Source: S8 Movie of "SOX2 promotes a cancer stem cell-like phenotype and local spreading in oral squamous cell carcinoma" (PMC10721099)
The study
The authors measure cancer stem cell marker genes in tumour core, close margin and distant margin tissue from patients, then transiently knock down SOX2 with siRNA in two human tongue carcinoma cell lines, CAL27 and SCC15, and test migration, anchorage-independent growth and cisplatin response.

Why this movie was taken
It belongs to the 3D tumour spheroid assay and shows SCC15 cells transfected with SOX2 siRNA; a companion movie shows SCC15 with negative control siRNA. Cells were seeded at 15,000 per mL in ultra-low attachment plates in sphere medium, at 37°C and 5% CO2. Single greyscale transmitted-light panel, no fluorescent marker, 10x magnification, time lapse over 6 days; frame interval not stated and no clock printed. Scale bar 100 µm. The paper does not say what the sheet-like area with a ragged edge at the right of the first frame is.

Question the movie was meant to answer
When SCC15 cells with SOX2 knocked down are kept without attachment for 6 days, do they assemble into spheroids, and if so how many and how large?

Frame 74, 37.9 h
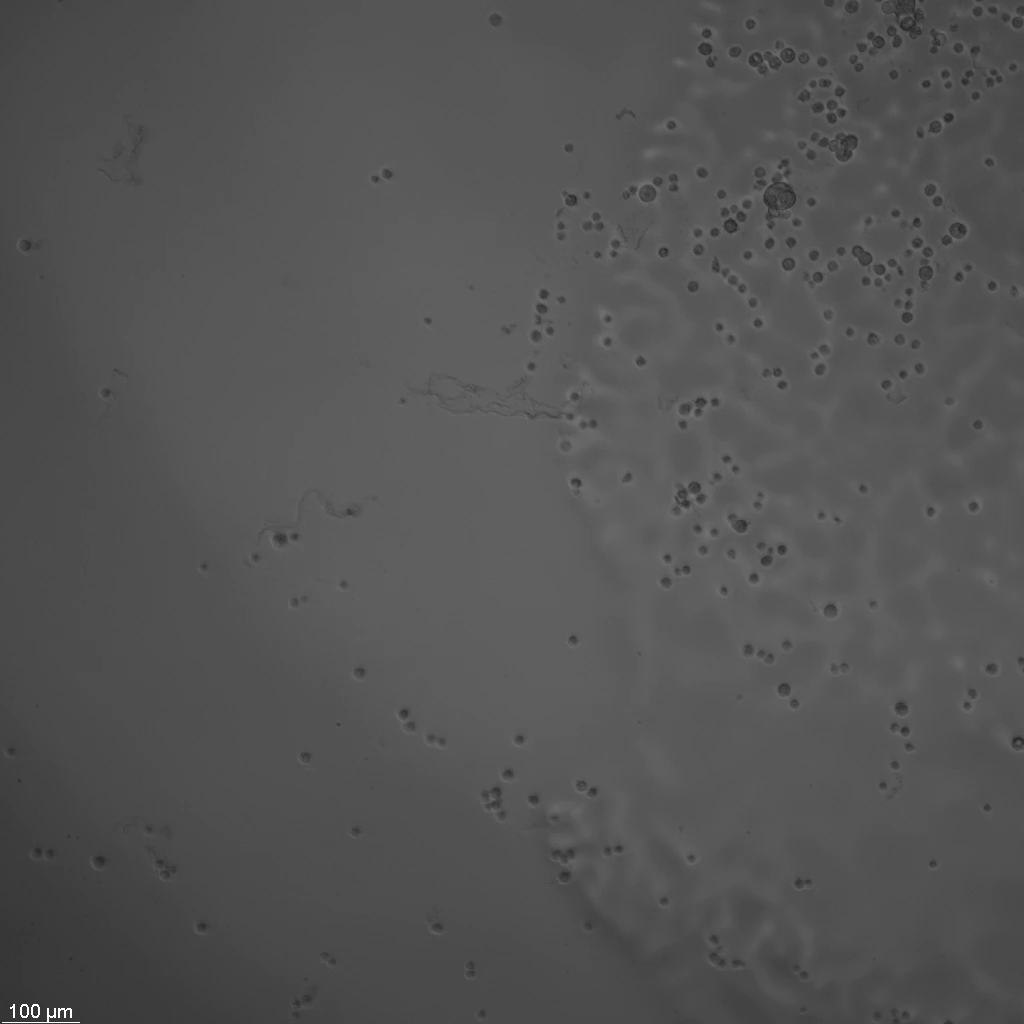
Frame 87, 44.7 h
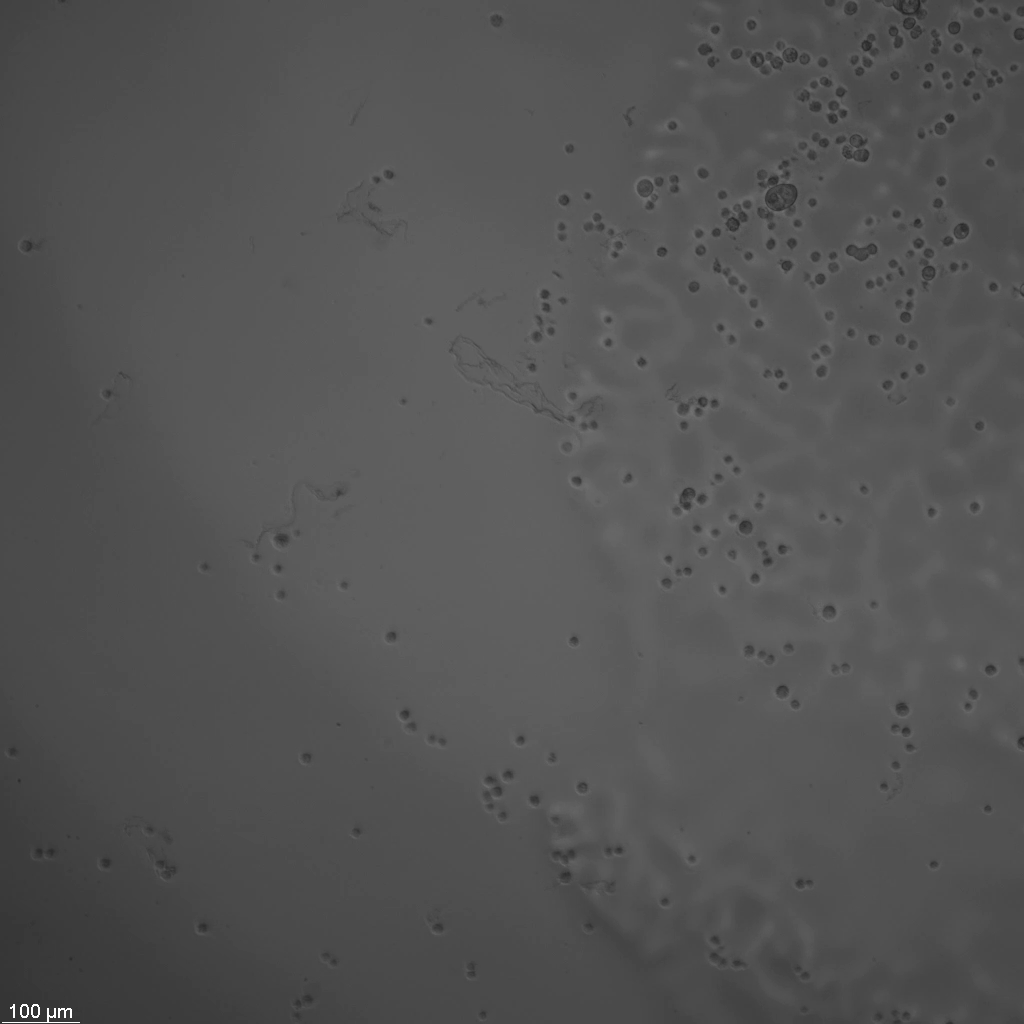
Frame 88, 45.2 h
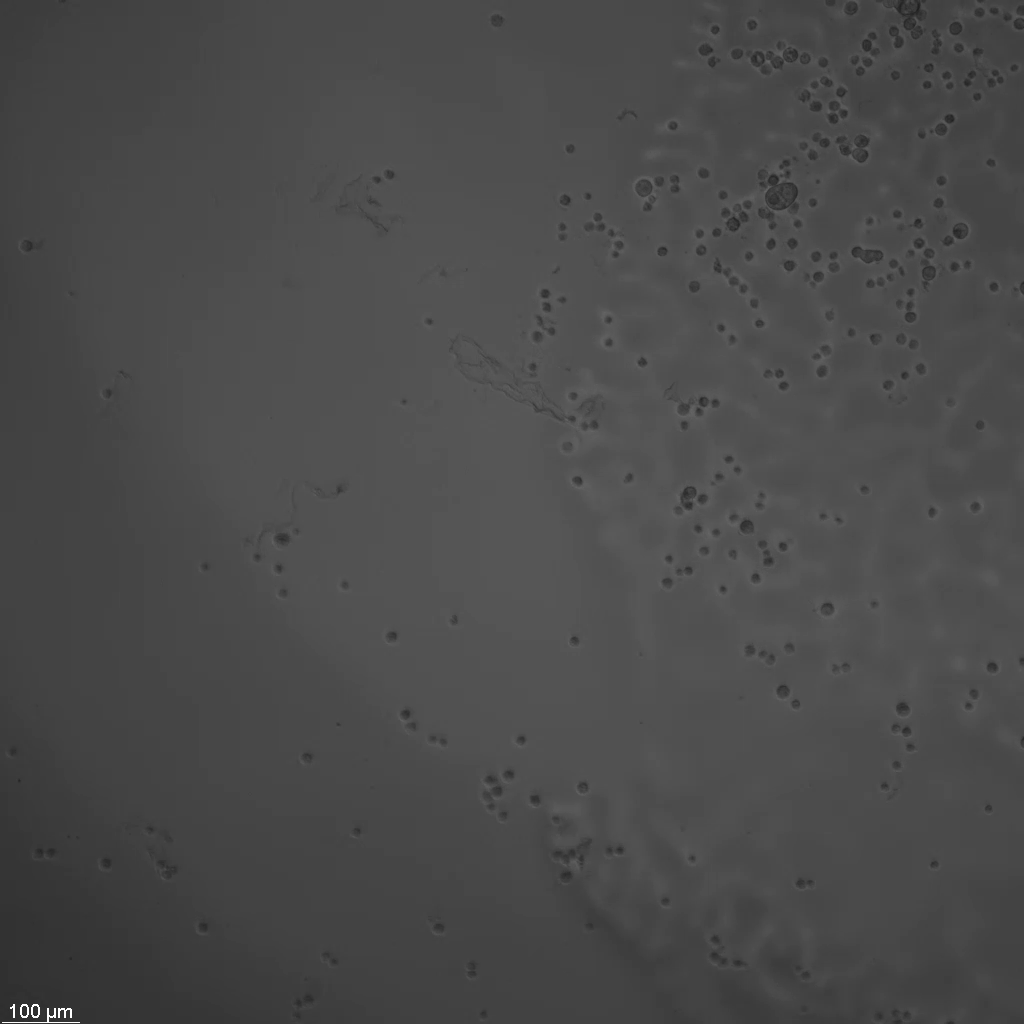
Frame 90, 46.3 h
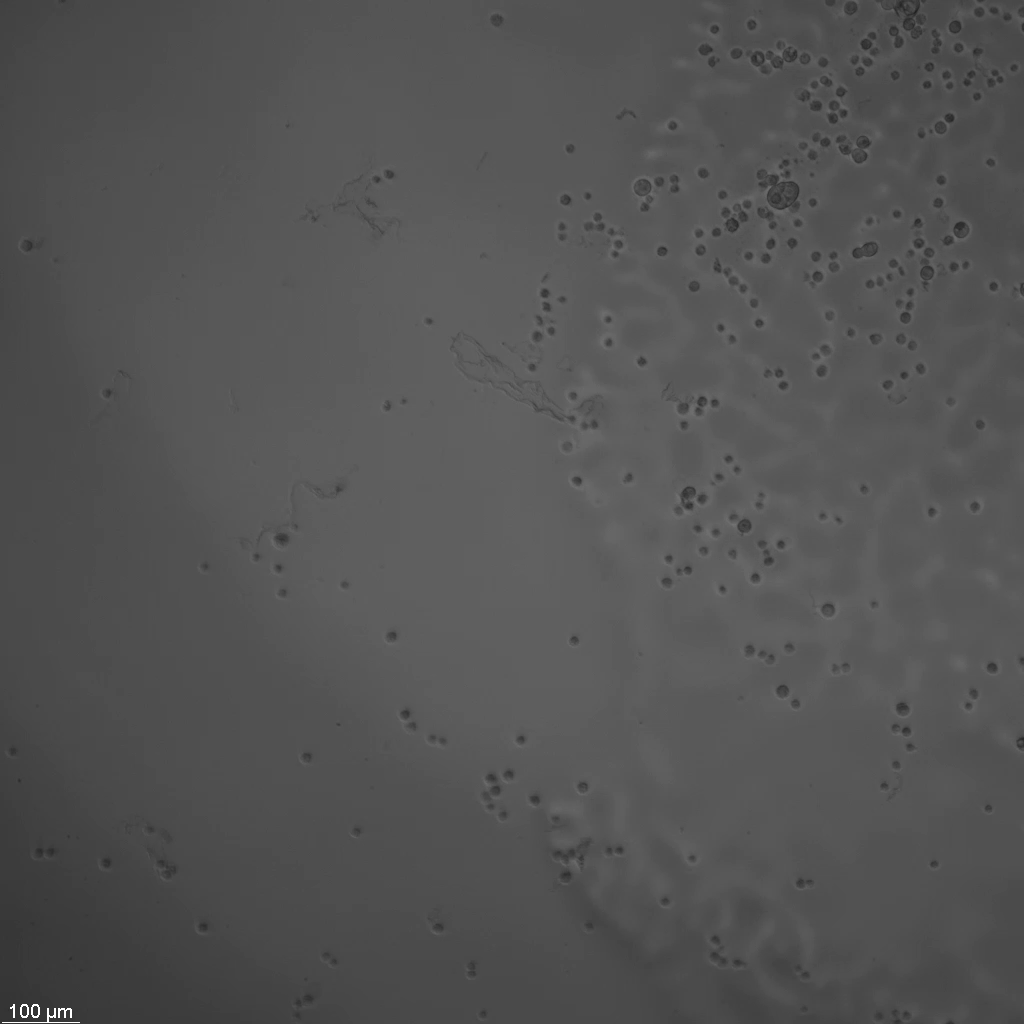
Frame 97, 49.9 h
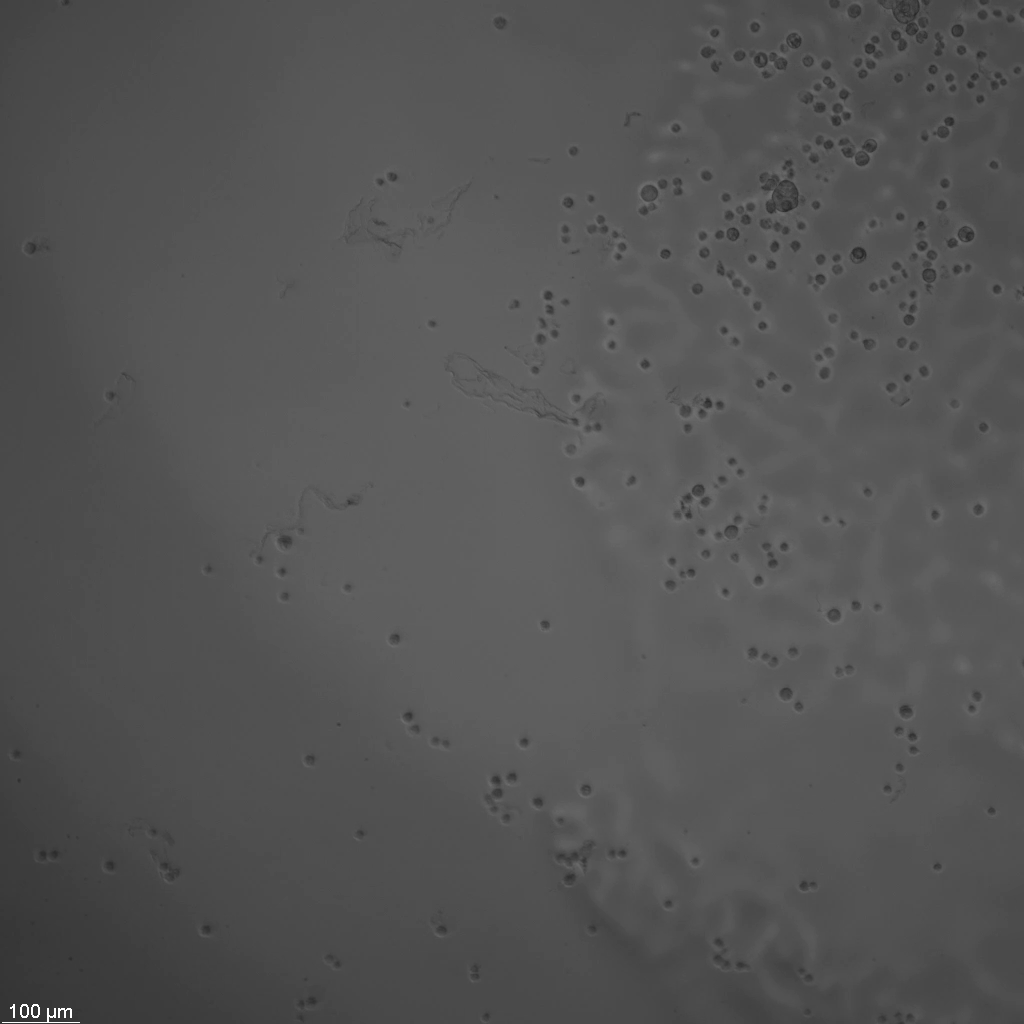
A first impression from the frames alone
The knot's shrinkage fits loss of visible cells only if it was flat, not a sphere. My notes put the knot at about 43 µm wide near its peak and about 24 µm at the end, while nearby separate bodies rise from 7 to about 15. A sphere shrinking that much loses about 83% of its volume, equal to roughly 50 single cells of 11 µm. The extra neighbours account for only about 8. A one-cell-thick disc would lose the area of only about 10 or 11 such cells, close to the gain seen. Either the knot was a flat raft that came apart cell by cell, or it was a true ball that lost most of its material by death or strong compaction. These are different biological failures, and width alone hides the difference. The calculation assumes simple shapes and ignores packing gaps and cells drifting in.

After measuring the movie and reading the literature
A small tumour-cell clump shrinks while shedding cells
In a dish of SOX2-silenced tongue cancer cells, one clump of roughly 16-21 cells rounded up and then narrowed from about 42 to 25 µm over five days while cells came off its edge; it was probably more than one cell thick, but its height was never imaged.

Two tests needed to settle shape and mode of failure cannot be run on this movie: there is no z-stack and no death or nuclear dye. What follows concerns one knot.

The observation holds. The knot narrows from about 42 µm at 26-31 h to about 25 µm, and bodies within 60 µm rise from about 9-10 to above 20, a net gain of 11-16. Consecutive frames show cells bulging, separating, dimming and staying nearby. With stage jitter removed, 12 of 20 tracks that start after frame 46 begin within 15 µm of the knot edge. Among neighbours still present at the end it is 6 of 14; the other 8 begin 20-43 µm away and were not resolved, so some drift-in remains possible.

The reader's either/or depends on an 11 µm cell. Loose cells begin at a cube-mean of 14.5 µm and are 11.6 µm by frame 56. With the first value a sphere must lose 16.5-20 cells and a monolayer 5-6; with the second, 32-39 and 7.5-9. The observed gain favours a thick body in the first case and a flat one in the second. Nobody can see the size of cells inside, so this budget cannot decide.

Assembly gives a better test. By eye about 16-21 cells entered. A monolayer of the measured width holds 8-13 over the two cell sizes, a sphere 22-49. Cells also overlap while assembling, and round bodies lie inside a complete rim. I therefore judge one cell layer unlikely, and leave a near-sphere or a flattened multilayered cushion open. A control CAL27 raft tested the count: by eye it lies nearer the sphere, by detector about midway. Rim sharpness gave no usable height cue.

A second knot here and one clump in CAL27 siSOX2 also narrow. One clump in each control was measured only to frame 56, where both were growing; later they loosen by eye. Cause, cell death and dependence on SOX2 are untested.

The source paper gives day-6 number and diameter; Fig 5 and the passages read show no time course or shedding. The nearest paper opened, PMC6997397, already describes dense spheroids shrinking by shedding outer dead cells after radiation, and a corona of shed dead cells after heat. Only the setting is new. This is a modest case of a known process, and the flat-raft inference is weakened, not excluded.

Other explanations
1. One-cell-thick raft coming apart (the reader's favoured reading), about 13-15%. For: with 10.8 µm cells a disc loses 9-10, with 11.6 µm 7.5-9; 6 firmly traced edge-born final neighbours; late neighbours are that small. Against: about 16-21 cells went in but a monolayer holds 8-13; overlap in z during assembly; inner bodies inside a full rim.
2. Flattened multilayered cushion, about 35%. Fits if cells inside had shrunk to about 11.6 µm (effective thickness about 0.35-0.45 of a sphere). Only z-stacks separate it from the near-sphere.
3. Near-sphere whose loss is mostly invisible (internal death, compaction), about 15-20% as the main route of loss. For: if cells inside were small, 32-39 must be lost and only 11-16 appear; the inside looks vacuolated; some shed cells fade to ghosts. Against: at seeded cell size the visible cells cover most of the loss.
4. Neighbours drifting in: 8 of 20 later tracks start 20-43 µm from the edge, so some drift-in is not excluded; none of the final neighbours starts beyond 48 µm.
5. Focus or contour artefact: unlikely; the rim stays visible, and two other clumps also narrow.

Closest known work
PMC6997397 (opened by passages) is nearest: time-lapse of HCT116 spheroids after heat or radiation, growth curves also in CAL27. Irradiated spheroids stay dense while dead cells detach from outer layers and the spheroid shrinks from the outside inwards; after heat, PI-positive cells are shed and stay close as a corona. Same: dense body, edge shedding, ring of shed cells, shrinkage. Left as new: only the setting, a clump of about 16-21 SCC15 cells after SOX2 siRNA without such treatment, and no death dye here.
PMC6023212 (opened by passages): automated imaging of aggregation into microspheroids; same assembly phase, no shedding in the passages read.
PMC5400613 and PMC4909318 (search listings only): loose versus compact HCC aggregates; ellipsoid model for confocal spheroid stacks.

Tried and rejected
Counting check on a CAL27 control raft: 37-44 cells by eye, 30-31 by blob detector (26-27 in the part that joined), becoming a 55.5 µm ball. With 14.5-15.2 µm cells a sphere holds 49-56 and a monolayer 13-15 (my arithmetic). The eye count lies nearer the sphere; the detector count lies about midway, and in absolute numbers nearer the monolayer. So my earlier statement that this control supports the sphere was too strong: it argues against one layer and leaves the height open.
Tracker without jitter correction: broke at stage jumps, 0 final neighbours. Registration attempt failed on a library argument. Whole-field correlation returned zero shift; replaced.
Rim sharpness against body size as a height cue: inconsistent, no support for either shape.
Not done: volume step per shedding event (contours too noisy when cells touch), hand linking of the 8 unassigned tracks, control clumps after frame 56.

